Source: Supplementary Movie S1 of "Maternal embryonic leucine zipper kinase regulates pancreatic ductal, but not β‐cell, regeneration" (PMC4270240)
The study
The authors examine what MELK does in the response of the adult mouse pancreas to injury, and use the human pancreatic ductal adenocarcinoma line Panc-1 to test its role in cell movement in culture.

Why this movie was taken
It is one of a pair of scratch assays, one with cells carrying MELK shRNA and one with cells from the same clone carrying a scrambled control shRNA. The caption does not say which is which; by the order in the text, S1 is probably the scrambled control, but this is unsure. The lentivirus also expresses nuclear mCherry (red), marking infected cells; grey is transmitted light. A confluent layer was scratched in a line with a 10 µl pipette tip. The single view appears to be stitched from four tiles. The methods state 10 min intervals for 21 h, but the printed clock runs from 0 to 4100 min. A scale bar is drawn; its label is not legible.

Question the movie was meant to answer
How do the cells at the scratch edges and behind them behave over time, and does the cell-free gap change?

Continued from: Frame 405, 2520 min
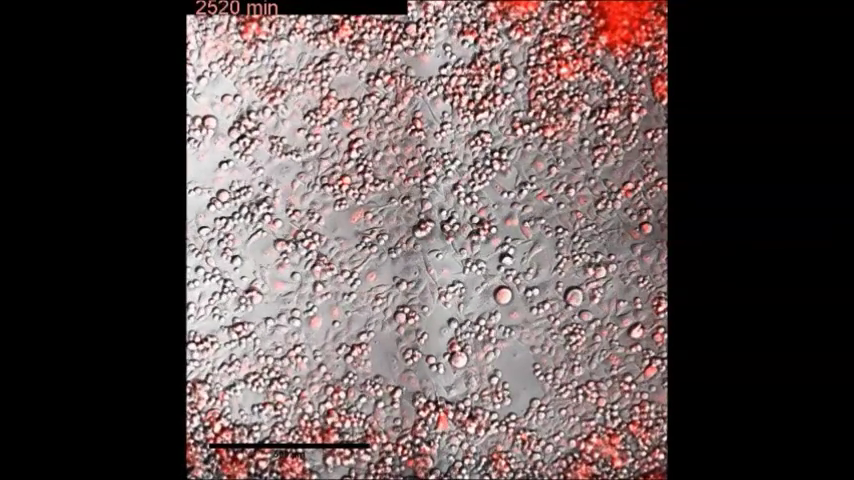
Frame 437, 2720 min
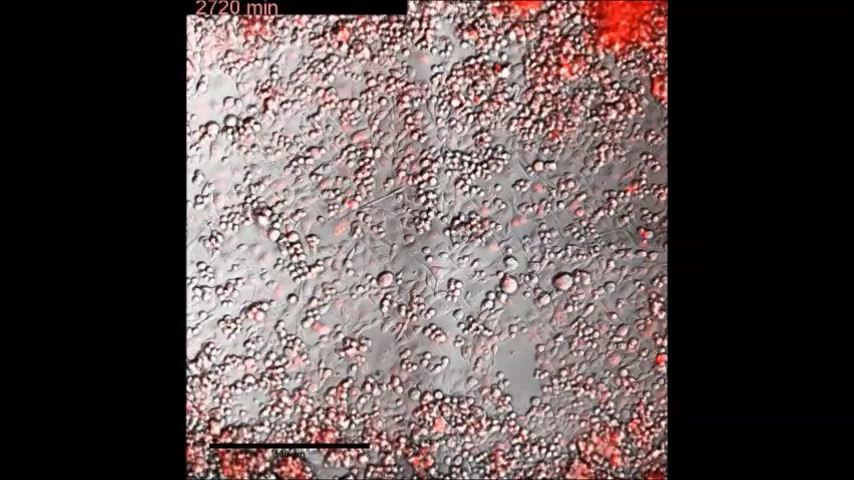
Rounding continues to spread from cell to cell, while one older sphere re-adheres without dividing. The large smooth cell beside the lower opening, a single sphere since about 2190 min, begins to flatten by about 2540 min and is a broad, thin cell with one diffuse mCherry area by about 2590-2620 min, with no daughters seen. Several hours round followed by respreading would fit mitotic slippage, or loss and recovery of adhesion without mitosis.

A flat mCherry-positive cell in the former gap draws in between about 2600 and 2620 min and is a smooth sphere by 2650 min, undivided 70 min later. This could be mitotic entry, though a single outline cannot prove it. Two other large spheres persist as single bodies, looking irregular only where small round cells press against one of them. They have now been round for about 250 min, long for normal mitosis, so arrest or weak adhesion is becoming likelier.

The flat spotted cell creeps further sideways. Near it, a spindle-like cell extends a long, straight process by 2600 min and keeps it, while flat neighbours cover most of the bare pocket. Small rounded cells nearby tighten into chains and a raised clump, again suggesting strong cohesion. The lower opening persists.

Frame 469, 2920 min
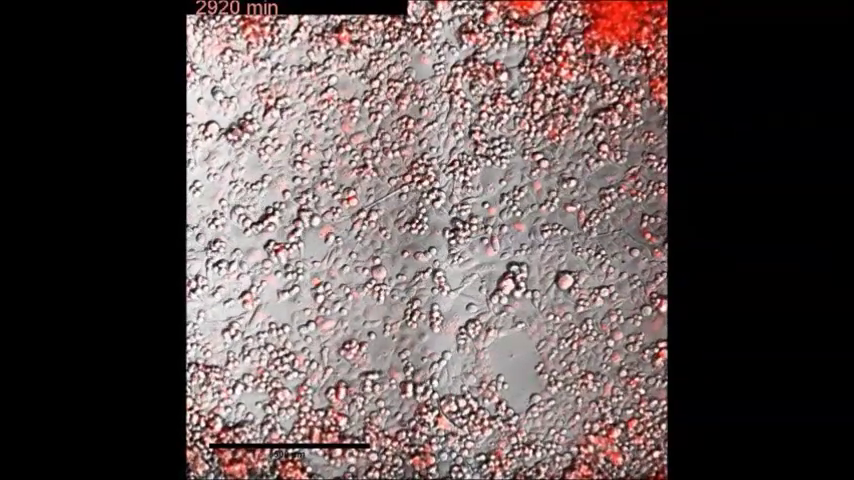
Another rounded mCherry-positive cell now re-adheres without visibly dividing. The former-gap cell that became a sphere by 2650 min is still thick at 2850 min, but by 2900-2920 min it is flatter, with one broad, diffuse mCherry patch and no clear daughter. About four hours of rounding that ends in respreading would fit mitotic slippage or failed cytokinesis, but also temporary loss of adhesion without mitosis; chromosomes are not resolved. One of the two large spheres stays smooth. Small rounded cells gather around the other between about 2850 and 2900 min and partly hide it, so its lumpy outline is probably neighbours piling on, though blebbing or abnormal division cannot be excluded.

The chain of small rounded cells shortens, bends and gathers into two clumps by 2900 min, probably through cell-cell tension, leaving bare substrate alongside. Into this side the spotted cell keeps creeping, its mCherry becoming more compact. The spindle-like cell's process persists. The lower opening enlarges by more than a quarter, suggesting that clumping and pulling by its neighbours can undo local closure.

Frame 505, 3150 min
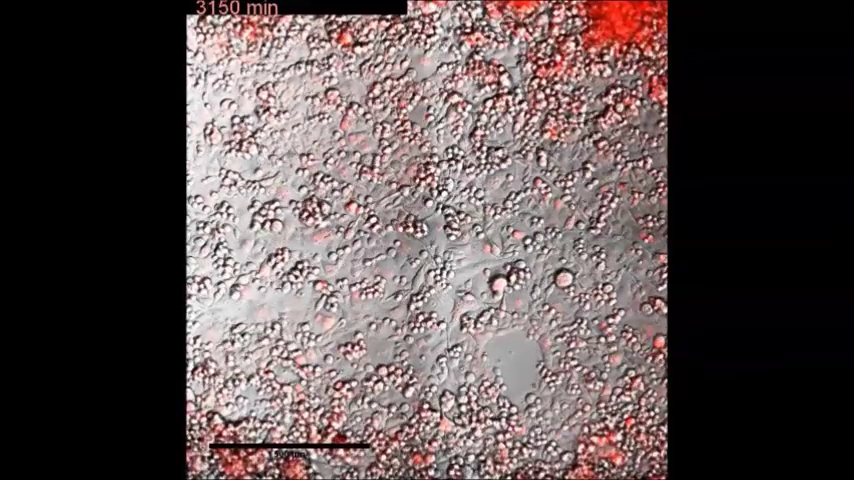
Cohesion now dominates over migration: small rounded cells pull together into compact balls while flat cells creep over the substrate between them. Around the spotted cell, loose chains gather into dense clumps by about 3000-3040 min and tighten further. This fits contractile tension across cell-cell contacts, though adhesion molecules are unlabelled. A thin process strung between clumps across a bare pocket is gone by 3150 min, when flat cells appear to cover most of that pocket. The spotted cell moves little. Nearby, the spindle-like cell's long process shortens by 3110 min and is lost by 3150 min, after about nine hours.

Both large mCherry-positive spheres remain whole. The one half hidden by small cells shows as a large smooth sphere beside them by about 3080-3150 min, confirming that neighbours had piled over it, and its partner also stays undivided. After more than ten hours round, arrest or weak adhesion is likelier than ordinary mitosis. The respread former-gap cell flattens further, then becomes untraceable, without clear daughters. The lower opening rounds and shortens slightly, but stays bare.

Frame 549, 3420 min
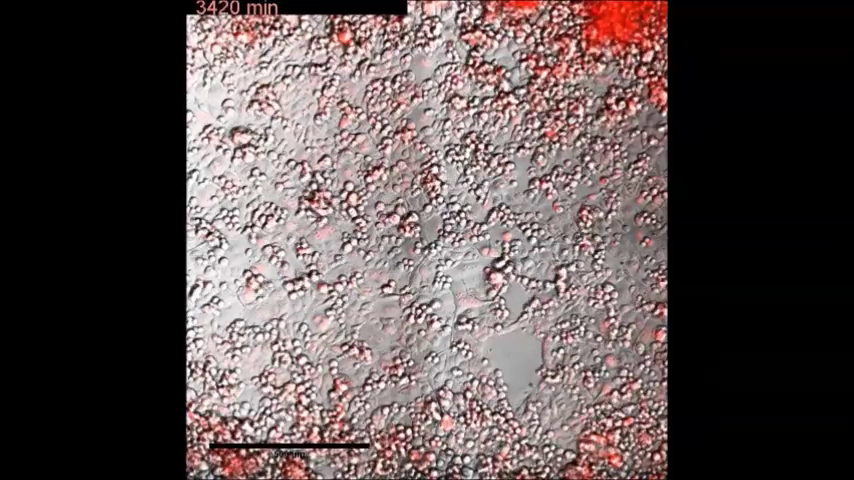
Cells are now partly undoing their own clumping, while tension and crawling keep opening and filling bare substrate. In the spotted cell's neighbourhood, two clumps of small rounded cells tighten into balls by about 3250-3320 min, then loosen or shrink by 3420 min. My claim that cohesion dominates was therefore too strong: these contacts seem to be remodelled continually. The spotted cell stays flat and almost stationary, its signal still in spots.

Small rounded cells also reach the two large old spheres. A chain of them joins one from about 3300 min; that sphere then looks elongated and lumpy, and only small bodies are clear there at 3420 min. The other keeps a large outline to about 3380 min with small cells crowding onto it. Neighbours covering or deforming them is the likeliest reading, but blebbing or delayed abnormal division remains possible.

Between them and the lower opening, a new bare pocket appears by about 3290 min and enlarges beside a chain of rounded cells, while the opening itself extends to a point with little change in area, probably through contraction of neighbouring cells.

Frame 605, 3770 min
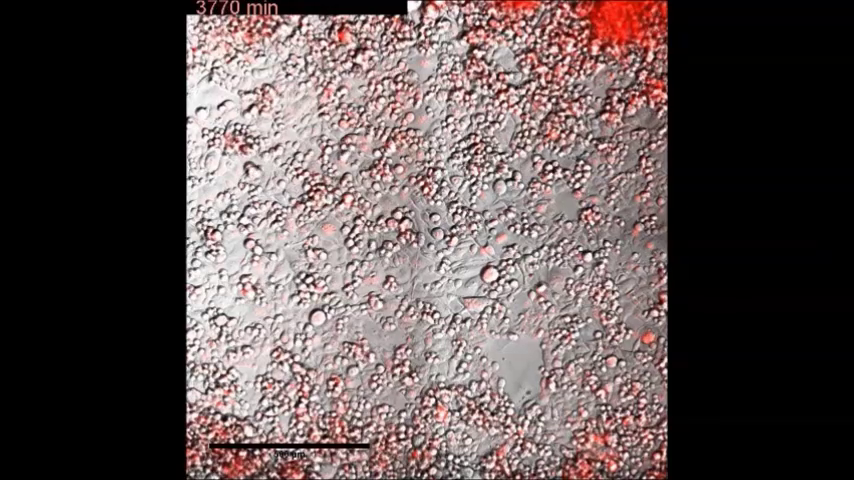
Large, mCherry-positive cells remain alive and whole while flat neighbours renew local closure. Both old spheres show again as smooth single bodies by about 3510-3550 min, after small cells had crowded over them. One remains a conspicuous sphere to 3770 min. The other re-adheres: it loses its refractile rim from about 3600 min and by 3720-3770 min is a broad, flat cell with one diffuse mCherry area and no daughters. After many hours round, this fits mitotic slippage or failed cytokinesis, or prolonged weak adhesion that has recovered; it argues against death.

Another flat mCherry-positive cell, in the lower sheet, rounds up gradually between about 3680 and 3770 min and stays undivided. Mitotic entry is possible, but so is weak adhesion, as several smooth, mostly unlabelled round cells also appear nearby.

Flat cells spread over last interval's new bare pocket by about 3600 min, and over another in the former gap by 3770 min, while a pocket opens in the upper sheet by 3720 min. The lower opening loses its pointed end and about a quarter of its area but persists. The flat spotted cell barely moves, and its mCherry becomes more compact.

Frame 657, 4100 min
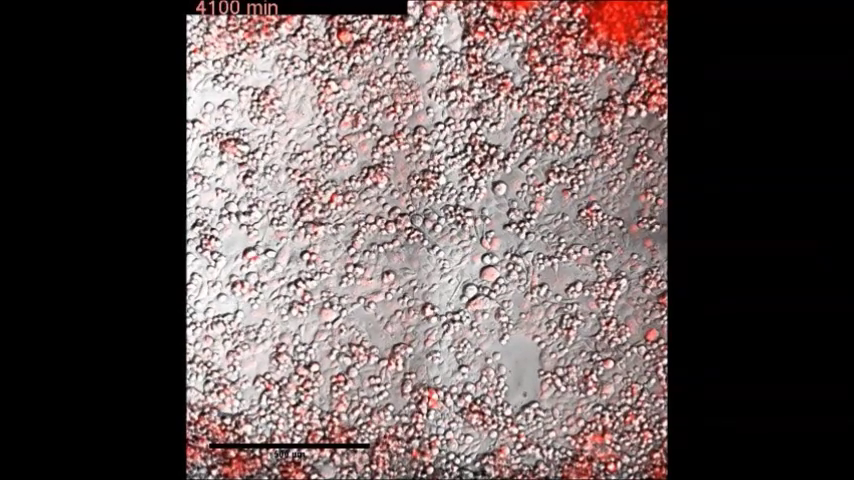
Several mCherry-positive cells switch between spreading and rounding, while flat neighbours partly close the lower opening. The spotted cell, flat and nearly still for so long, draws in to a thick teardrop between about 3870 and 4000 min, then gives way to small lumpy bodies and is no longer traceable. Mitotic entry, blebbing or neighbours covering it all remain possible. Two other flat mCherry-positive cells near the persistent large sphere also thicken, so adhesion is probably being lost repeatedly.

Another large sphere goes the other way: it becomes irregular by 3940 min, then flattens around one diffuse mCherry patch by 4100 min with no clear daughter, again fitting mitotic slippage or simple re-adhesion.

Cells beside the lower opening spread over its broad shoulder by about 3940 min, narrowing it by about a quarter and cutting its area by roughly a sixth, but bare substrate remains there and elsewhere. The wound is thus long bridged, yet the layer stays unsealed; whether MELK matters requires the paired movie.

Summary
Panc-1 cells close most of a scratch by a steady advance of both margins, then keep rearranging without sealing the layer. From the first couple of hours, crowded, rounded cells flatten into free space while others crawl behind broad, probably actin-driven lamellae. The gap narrows by about a quarter by 400 min, to about 30% of its starting width by 1020 min and about an eighth by 1270 min. Cells several rows back translocate too, so the advance is more than edge spreading. Single cells sometimes leave a front and rejoin it. Cells bridge the gap around 1450 min and interleave by 1620 min. Some cells divide meanwhile: rounded cells cleave in two near 1200 and 1550 min. Afterwards, flat cells fill pockets while rounded cells clump and loosen, probably through contractile cell–cell contacts, and new pockets open. Large mCherry-positive cells repeatedly round up; a few cleave, but several re-adhere whole. By 4100 min the former gap holds clearly more rounded cells than at 1950 min, through proliferation, immigration or both. mCherry marks infected cells, including some leaders.

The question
The movie answers the behavioural question clearly for the gap and partly for the cells behind it. Both margins move inward as loose, mostly continuous fronts (0–1270 min). They meet through single cells and chains (1450 min) and then mix (1620 min), so no continuous cell-free gap remains. Bare pockets persist to 4100 min. Cells behind flatten, follow and later clump; division occurs, but crowding hides how much it contributes. In the paired movie the gap closes about half as fast (about 62% left at 1020 min against 30% here) and is still open at 1950 min. If this movie is the control, that agrees with MELK promoting migration, as MELK shRNA slowed wound closure in oesophageal carcinoma cells (PMC6997270). But it is one scratch per construct, of uncertain identity, and the other movie's upper margin starts sparser, so it is not proof. Timing needs care, because the clock (about 68 h) disagrees with the 21 h in the methods.

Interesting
1. Large mCherry-positive cells stay round for hours and then respread as one cell (about 2190–2620, 2650–2920 and up to 3770 min), and large cells with spotted signals still crawl (1020–2410 min). Spots existed before their rounding. In other cells, mitotic slippage produces multinucleate cells that survive for days (PMC4562906), but weak adhesion could also explain the rounding. Large undivided spheres occur in the paired movie too, so they are not specific to one construct. I am fairly sure of the respreading, less of the cause. Test with H2B and membrane reporters, and compare uninfected cells.

2. A leading mCherry-positive pair turns back as opposing cells arrive (1480–1770 min), rounds into one sphere (2120 min), then cleaves (2160–2180 min) into bodies that leave three flat mCherry patches by 2360 min. This resembles contact inhibition of locomotion, then possibly multipolar division, in a probably binucleate cell. I am fairly sure of the reversal and cleavage, less of their causes. Test with sparse collision assays, with and without N-cadherin or Eph receptor blockade, and nuclear imaging.

3. A small opening in the lower sheet, present by about 850 min, outlasts the much wider scratch and grows about threefold between 1770 and 2920 min before shrinking to about 60% of that size by 4100 min. Local tension, few leaders or poor substrate could keep it open. Its growth is clear; the reason is unknown. Test with myosin inhibition, traction-force imaging and matrix staining.

